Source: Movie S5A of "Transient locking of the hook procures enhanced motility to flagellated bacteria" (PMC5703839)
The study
The authors film fluorescent flagellar filaments of bacteria swimming in soft agar or in a water-based liquid crystal, and ask how bacteria change swimming direction in restrictive media. Most of the work uses a Salmonella strain with a single flagellum. Filament shape (diameter and pitch) is used to infer rotation direction: the normal, left-handed shape goes with counterclockwise rotation; curly or semi-coiled, right-handed shapes go with clockwise.

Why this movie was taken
To look at a second species, E. coli strain HCB1737, which typically has 4–6 filaments. Filaments carry a cysteine in FliC and are labelled with a maleimide Alexa Fluor dye (546 or 488; which one is not stated for this movie), shown in green. The medium appears to be the aligned DSCG liquid crystal, about 12 wt%. It is a single fluorescence panel with a clock at upper right, 0.00 to 8.81 s, about 30 frames per second. The magenta circular arrow at upper left probably marks rotation direction, but the text does not explain it. No scale bar is given.

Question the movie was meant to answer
How do the shape, position and motion of the filaments of a multi-flagellated bacterium change over time, in particular when motors change rotation direction?

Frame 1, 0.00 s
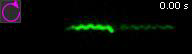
This system is an E. coli cell propelled by several flagella. Each has a rotary motor in the cell envelope, powered by proton flow, a flexible hook, and a helical filament several micrometres long built from FliC flagellin. Only the filaments carry dye, so the cell body is dark and has to be inferred. In ordinary liquid, counterclockwise motors keep filaments in the left-handed normal form, and these gather into one pushing bundle. When a motor switches to clockwise, the reversed torque can convert its filament to a right-handed form and pull it out of the bundle, so the cell tumbles and reorients. An aligned liquid crystal should resist such turning, so the movie asks what the filaments do instead when motors switch.

At the start, the flagella are split into two groups, both extended along a single line, as expected if the liquid crystal's alignment confines them. One group is bright and probably contains several filaments; the other is much fainter, perhaps a single filament. Both show similar, regular shallow waves, consistent with the normal form, though handedness cannot be read here. The body probably occupies the dark gap, with filaments off both ends, but it could instead lie alongside the bright group. One still frame cannot show rotation or swimming direction.

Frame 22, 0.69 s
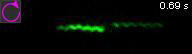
The cell is now swimming slowly along its own axis, probably pushed by the faint trailing filament alone, with the bright bundle carried passively in front. Both groups advance by roughly one helical wavelength without reversing, and the dark gap travels with them, which supports a single cell body linking them there. Both keep shallow waves, with no sign of conversion to a curly or semi-coiled form.

The two groups behave very differently. Along the faint group, waves run from the cell toward the free end at about 10 per second, as for one helix spinning about 10 times a second. This direction would push the cell the way it moves, and is what counterclockwise rotation of a left-handed filament does (PMC6048115), though undersampling could hide a faster or opposite spin. The bright bundle's waves stay almost fixed relative to the cell, so its filaments are probably not spinning; rotation at exactly the frame rate is a less likely alternative. The idle bundle would then add drag.

The bent inner end of the bundle gradually flattens, probably as the body slowly rolls against the spinning filament. The groups become slightly offset yet stay nearly parallel, consistent with the liquid crystal constraining them.

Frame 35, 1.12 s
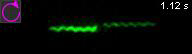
The cell keeps swimming the same way, with the trailing filament still spinning at about 10 turns per second and no sign of a motor switch. Both groups advance together by a little under one helical wavelength, somewhat faster than before. Taking the normal pitch of about 2.2 µm (PMC12173490), that is roughly 4 µm per second, slow for E. coli. High drag is one likely reason, and having one visibly spinning filament push both the body and an idle bundle is another.

The bright bundle straightens along the swimming axis, but its waves do not run along it; they travel with the cell as a nearly rigid shape. Its inner end changes from dipping to one side to curving to the other, as expected if the body and the bundle attached to it slowly counter-rotate against the spinning filament. Neither group widens, coils up or swings away, so nothing suggests a shape conversion.

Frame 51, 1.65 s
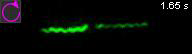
The cell keeps swimming at about the same pace, roughly one helical wavelength in half a second, pushed by the spinning trailing filament with the bright bundle still leading. Neither group reverses or changes to a wider, curly or semi-coiled helix, so nothing here shows a motor switch.

The main change is at the cell-facing end of the bright bundle, which curves further toward the line of the trailing filament. It is clearly bent by about 1.3 s and then stays on that side. The bundle's shallow waves also hold their places relative to the cell, drifting only slightly, so bend and waves together behave as one shape fixed to the body, while waves keep running along the trailing filament. The bundle's filaments are probably rooted on the body's flank and curve there. The slow drift suggests that the body rolls only a fraction of a turn per second, a small counter-rotation to a filament spinning at about 10 turns per second. The trailing group tilts slightly but remains nearly parallel to the bundle, consistent with continued confinement by the liquid crystal.

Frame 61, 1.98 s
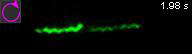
The cell keeps swimming with the bright bundle in front, and there is still no sign of a motor switch. Both groups advance by about two thirds of a helical wavelength in a third of a second, much as before, and neither reverses or coils up. Waves still run outward along the trailing filament, so its motor keeps turning.

What changes is how the filaments meet the cell. The cell-facing end of the bright bundle sharpens from a gentle curve into a short, steep bend by about 1.75 s and stays bent to the same side. Meanwhile the cell-facing part of the trailing group sinks the other way, so that group now slants across the swimming axis. Probably the two groups are rooted on opposite flanks, or the body has tilted slightly between them. The persistent bend again argues against fast body rolling.

The trailing group also dims midway along its length, probably where part of it leaves focus. The regular waves running along it fit one continuous filament better than two lying end to end.

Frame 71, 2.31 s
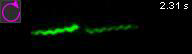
The cell keeps swimming with the bright bundle in front, but it slows to roughly half a helical wavelength in a third of a second. Both groups still advance together and the gap between them hardly changes. Neither reverses, widens or coils, so there is still no visible sign of a motor switch.

The bright bundle straightens: its steep bend beside the cell eases while its far end swings the opposite way, leaving the whole bundle slanted across the swimming axis. The trailing group slants almost parallel to it but offset sideways, which supports rooting on opposite flanks of the body, or a tilted body between them. Probably the filaments are relaxing elastically into line with their bases, within the small tilt the liquid crystal permits. That misalignment might add drag and contribute to the slowing.

The trailing group's dim middle fills in, leaving an even row of waves. This favours one continuous filament or bundle that had briefly left focus over two lying end to end.

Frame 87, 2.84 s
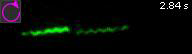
The cell keeps swimming with the bright bundle leading, at a fairly even pace of about one helical wavelength in half a second, so the slowing just before did not lead to a stop or reversal. Both groups still show shallow waves, with no sign of a conversion that would mark a motor switch.

The bright bundle's upturned, cell-facing end flattens gradually, nearly merging with the rest by 2.74 s, while the bundle's slant eases slightly. This probably reflects slow turning of the body or filament bases. Meanwhile its leading tip becomes a fainter, thinner wave ahead of a bright, thick stretch nearer the cell. Probably one filament extends beyond shorter ones bundled behind it, supporting several filaments in this group, although a tip leaving focus could look similar.

The gap stays constant at roughly one wavelength, about 2 µm for normal filaments. That fits an E. coli body lying between the groups.

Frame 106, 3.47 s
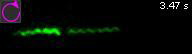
The cell keeps swimming with the bright bundle in front, covering a little under one helical wavelength in about 0.6 s, somewhat slower than before. Neither filament group reverses, widens or coils, and the trailing filament keeps spinning, so no motor switch is visible.

The clearest change is where the bundle meets the body. Its cell-facing end, nearly flat at first, begins to dip by about 3.04 s and becomes a steep hook by 3.37 s, on the side opposite to the earlier persistent bend. It also dipped this way at the start, so the bend has gone from one side to the other and back in roughly 3 s. Over the same time the bundle's waves have drifted by about one wavelength toward its tip, as a helix fixed to a body making one turn would do. The body is therefore probably rolling at about 0.3 turns per second, counter to the trailing filament, and carrying the idle bundle around with it; rocking of the bases is now less likely.

Both groups lie closer to one line, as expected from liquid-crystal alignment. The faint leading tip persists, favouring one longer filament over a passing loss of focus.

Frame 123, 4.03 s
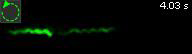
The trailing filament's motor has probably just switched rotation direction, and the filament begins to respond. The authors' rotation marker changes at 3.96 s to a different style with its arrowhead on the opposite side. From that moment the waves that had been running outward along the trailing filament slow down, and within one or two frames its cell-facing part jumps sideways and begins to sag, while dimming near the cell. A reversed torque enters the filament at its base, so a response starting there is expected. Neither group coils up, so no conversion to a curly or semi-coiled form can be seen yet.

Before the marker changes, the cell keeps swimming with the bright bundle leading, and by 4.03 s it is slowing. Loss of swimming together with the loss of waves in the faint filament supports that filament as the engine. The bright bundle shows no change in its own waves, which were already fixed to the cell, and its cell-facing end stays hooked to the same side, so any body roll is slow.

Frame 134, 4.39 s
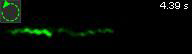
The cell has stopped advancing because its one visibly spinning filament no longer sends waves outward. The bundle comes to rest by about 4.1 s and then holds its place, and the outer half of the trailing filament, still in shallow waves, stands still too.

The part nearest the cell behaves differently. It bows to one side, and the bend spreads outward over about two wavelengths by 4.3 s. Close to the body it keeps shifting from frame to frame, so the motor probably still turns there, in the reversed sense the authors' marker indicates, while the outer part does not follow. A change that starts at the base and moves outward is how a torque-driven conversion of filament shape would spread. Yet the bow spans two or more normal wavelengths, whereas curly and semi-coiled helices are known to have shorter pitches. It may therefore be elastic buckling, or a conversion too incomplete or poorly resolved to recognise. The bright bundle barely changes, as expected if its motors were not turning before either.

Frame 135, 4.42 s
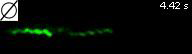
The trailing filament has probably stopped turning, or nearly so: the authors replace their rotation arrow with a struck-out circle, which most likely means no rotation. The filament agrees, because its cell-facing part, which had been shifting in most steps up to now, barely moves across this single frame of about 0.03 s. One step is weak proof on its own. The stillness of the bright bundle says nothing about a stop, since its waves were already fixed to the cell.

If the stop is real, a motor that had briefly run in reverse is now pausing. In other bacteria with flagella at one pole, pauses of motor rotation are described between swimming modes (PMC9021275). High load on the bowed filament could also hold it still.

The trailing group keeps its bow without tightening into a curly or semi-coiled helix, so shape conversion remains unsupported.

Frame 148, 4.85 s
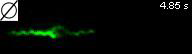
The trailing filament is now being drawn toward the cell, starting to transfer across the body to the bright bundle's side, and the cell begins to back up. Until about 4.56 s the filament stays nearly still, supporting the halt shown by the no-rotation symbol. At 4.59 s its cell-facing part moves again and arches to the side opposite the bow. From about 4.65 s the free end retracts by roughly two helical wavelengths, fastest after 4.72 s, while the arch crosses the dark gap and by 4.85 s meets the bright bundle's base, forming a fork.

The movement starts at the base and reaches the free end later, so a motor turning again has probably begun to fold the filament at its flexible hook, although the symbol still marks no rotation. Partial conversion to semi-coiled form could also shorten it, but the outer part keeps shallow waves and the arch shows no resolved coils.

From about 4.7 s the whole bright bundle, outer waves and hooked end alike, shifts toward the trailing side by about half a wavelength. The cell is probably pushed back as the filament is dragged the other way through the medium.

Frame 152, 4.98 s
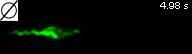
The trailing filament keeps transferring across the cell body to the bright bundle's side while the cell backs up. The trailing free end retracts by more than one and a half helical wavelengths in 0.13 s, about seven times the earlier swimming speed. The arch that crossed the gap moves the opposite way to the bundle: its crest slides past the hooked end and, by 4.98 s, folds against the bundle's base as a brighter, broader patch. Both ends of this rearrangement therefore support real filament transfer over loss of focus.

Probably torque at the filament base is pulling the filament past the body, with the fold travelling as length is passed across. The arch is wider than the normal waves, so partial conversion to a semi-coiled form remains possible, but no coils are resolved and the free end is still wavy.

The whole bundle shifts by a further fifth of a wavelength toward the trailing side, a pace close to that of earlier swimming. This could be thrust in the new direction or reaction to the filament being dragged past. The no-rotation symbol persists, so it may mark the transition rather than a motionless filament.

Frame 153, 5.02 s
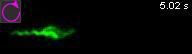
The authors now mark rotation as resumed, with the same circular arrow as at the start, so they read the filament as turning in its original direction again. The filaments cannot confirm this in a single frame step of about 0.03 s. The bright bundle barely moves, but at the recent backing-up pace it would shift by only about a twentieth of a wavelength in this time, so this says nothing against the cell moving back.

The transfer itself continues. The trailing free end draws in by roughly another half wavelength, at least as fast as just before, while the folded filament beside the bundle's base becomes brighter and more distinct. The short remainder loses its regular waves and blurs into a slanted, wider wedge, probably because it is moving or turning quickly during the exposure. A tightening semi-coiled helix could also look like this, but no coils are resolved.

The free end moves many times faster than the bundle, so the filament is being passed along the cell as well as carried by it.

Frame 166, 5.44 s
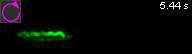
The cell has completed the filament transfer and now swims in reverse. The fold beside the bright bundle's base travels steadily along the bundle, about three to four helical wavelengths in 0.36 s, and disappears at the far tip by 5.44 s. The transferred filament has probably unrolled alongside the bundle, and a faint parallel band beside it may be part of that filament. Meanwhile the old trailing end shrinks to a dim stub, possibly a filament base or part of the cell body.

The bundle's hooked end and far tip shift by a further half to three quarters of a wavelength toward the former trailing side, so the backing up that began during the transfer continues without a break. With nearly all filaments behind the body, counterclockwise rotation in the normal form would push it this way, and the shallow waves left at the end fit that. The cell thus reverses without turning its body, as liquid-crystal confinement would favour. Rotation direction here still rests on the authors' marker.

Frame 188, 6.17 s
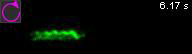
The cell now swims steadily in reverse, driven by the transferred filament, which spins beside the old bundle. The hooked end and the far tip both advance about one and a half helical wavelengths in 0.73 s, without a pause, close to or slightly above the earlier pace in the opposite direction.

The faint parallel band sharpens by 5.68–5.81 s into a separate, regularly waved filament. Waves run along this side of the bundle from the cell toward the rear tips at 9–10 per second, the same rate as before the transfer and again in the direction that would push the cell forward. The bright bundle's waves near the cell still hold their places, so the same filament seems to have been moved from one end to the other while the bundle stays idle. By 5.94–6.04 s the two strands touch or cross near the trailing tips, and by 6.17 s they blur into one broad band, so they lie close without clearly turning together.

The dim stub travels just ahead of the hooked end and swings from side to side at about the same rate, so it is probably the base of the spinning filament.

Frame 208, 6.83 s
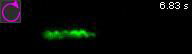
The cell keeps swimming in reverse with its filaments behind it, still without a turn or another switch. Both the hooked end and the trailing tips advance by about one helical wavelength in 0.66 s, somewhat slower than before and slowest in the first 0.1 s.

The transferred filament stays intertwined with the bundle but does not turn with it. At 6.27 s the two strands cross near the trailing tips, leaving open loops, as a spinning and a still helix passing in and out of register would. The loops then close into a broad band, and the trailing part remains wide and blurred at 6.83 s while the part nearer the cell is compact and bright. Waves keep running rearward at nearly 10 per second, while the bends of the bright part nearer the cell stay in place, so the two have probably not synchronised; the filament seems to spin against an idle bundle.

The stub ahead keeps swinging at a similar rate, brightens by 6.73 s and then appears as a thin line joined to the hooked end. This strengthens the idea that the spinning filament is rooted toward the front and runs back along the unlabelled body.

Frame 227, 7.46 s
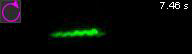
The transferred filament now lies so close to the bundle that the cell appears to swim with a single bundle behind it. The wide, blurred trailing part narrows by 7.03–7.13 s and stays a thin, wavy strand to 7.46 s, with no open loops or separate filament. Contact and hydrodynamic attraction may hold the strands together. They do not clearly turn in phase: small waves still run rearward at nearly 10 per second, while the large bends near the cell keep their places, as expected if one filament spins along a mostly idle bundle.

The trailing tips advance by about one helical wavelength and the cell-facing end by slightly more, at a pace similar to before. Tighter packing therefore brings no obvious gain in speed, which fits an unchanged single driving filament.

The stub flickers from side to side, is weak at 7.13 s and then clearer again, moving at about the same rate as the waves, so its changes probably come mostly from spinning. The bundle's cell-facing end slowly rises into a blunt crest, which could reflect slow body roll. The bundle tilts only slightly, consistent with continued confinement, and nothing suggests another switch.

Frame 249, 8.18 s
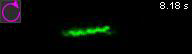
The cell keeps swimming in reverse with its filaments gathered behind it, with no pause or switch. The cell-facing end advances by a little over one helical wavelength in 0.72 s, and the trailing tip by about as much, with the pace easing after about 8.0 s. The arrangement has now lasted several seconds, so it is more than a brief recoil. No second strand separates. Waves still run rearward at about 10 per second until nearly 8 s but become weaker, while the bundle's own bends stay fixed to the cell, so the transferred filament probably remains the main engine.

The bundle's blunt cell-facing crest becomes an upturned end by about 7.95 s, while the stub fades and finally lies on the opposite side, forming a small fork. Probably these filaments are rooted on different flanks of the unlabelled body, and slow rolling shifts their bases in and out of focus. The bundle also tilts a few degrees, still within the small range seen earlier, so the liquid crystal probably continues to limit turning. The trailing tip dims, either leaving focus or containing fewer filaments.

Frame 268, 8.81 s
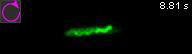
The cell slows sharply, probably because its spinning filament slows or stops. Both the cell-facing end and the trailing tip advance only about a third of a helical wavelength in 0.63 s, with almost no progress from about 8.3 to 8.5 s, and the cell does not reverse. The waves that had run rearward at about 10 per second can no longer be detected, and the stub, which had swung at that rate, now holds to one side for about half a second. Swimming thus fails together with the filament's rotation, as it did at the first halt. The overlap of strands could hide weak rotation. The authors' rotation marker is unchanged and nothing coils up, so a switch is not supported; a pause or high load would fit better.

From about 8.6 s, as slight progress returns, the trailing half widens and dims, and by 8.81 s a wavy strand runs along one side of a fainter band. Probably the strands are separating again, after the slowing began, so the loosening is unlikely to be its cause.

The cell-facing end stays upturned while the stub persists, then fades, so any body roll is slow. The cell ends the movie with its filaments still gathered behind it, without having turned around.

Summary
An E. coli cell swims by turning helical FliC filaments with membrane motors; here only the filaments are labelled, and the liquid crystal probably aligns them. From 0 to about 4 s the cell advanced at about 1.7 helical wavelengths (roughly 4 µm) per second, with a bright bundle in front and a faint filament behind. Waves ran outward along the faint filament at about 10 per second, so it probably pushed, while the bundle's waves stayed fixed to the slowly rolling cell and it probably only added drag. At 3.96 s the authors' marker flipped; the waves stopped, the filament bowed from its base and the cell halted. The marker showed no rotation from 4.42 s. From about 4.6 to 5.4 s the filament was drawn past the body and folded along the bundle, and the cell began backing up at about 4.7 s, before the marker returned to its original arrow at 5.02 s. The transferred filament then spun again at about 10 turns per second beside the bundle, and the cell swam back almost to its starting position at a similar pace. Near 8.1–8.3 s its waves faded and the cell slowed. The cell never visibly turned around.

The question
Largely answered for position and motion: two groups at opposite ends (0.00, 2.31 s), a halt with a bowed trailing filament (4.42 s), transfer (4.62–5.44 s), then backward swimming with all visible filaments behind (5.44–8.81 s). One filament appears to drive both directions, its waves running toward its free end each time. Shape is less clear. Shallow, normal-type waves dominate before and after; a bend spreading outward from the base and a travelling fold accompany the switch, but no curly or semi-coiled helix is resolved. If the marker's matching arrows both mean counterclockwise, a brief switch and pause let this filament move to the other end, so that the same rotation pushed the cell the opposite way. Handedness is unresolved, and wave direction could be affected by undersampling. Nothing shows that the bundle's motors turned or switched.

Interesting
1. One faint filament seems to do the work while a brighter, probably multi-filament bundle is carried along. This explains why pace was similar before and after the transfer, although filaments were first split between both ends. I am fairly sure of the contrast in wave motion; why the bundle is idle is unknown (stalled motors, damage by labelling, or jammed filaments). Filming above 100 frames per second would exclude undersampling.

2. Transfer starts at the filament's base, and the cell backs up before rotation is marked as resumed. The fold then reaches the bundle's tip by 5.44 s. Reaction to dragging the filament past the body may start the reversal. In other work, E. coli lacking CheY also reversed when filaments rolled to the other side of the body without any motor switch (PMC7326100), so filming such mutants in DSCG would show whether switching is needed.

3. At the end, the loss of waves coincides with the loss of swimming, with no change in the marker, and the strands loosen only afterwards. I am moderately sure of this, because strands overlap. A motor pause or high load are possible causes; labelling body and filaments in two colours and varying DSCG concentration could separate them.

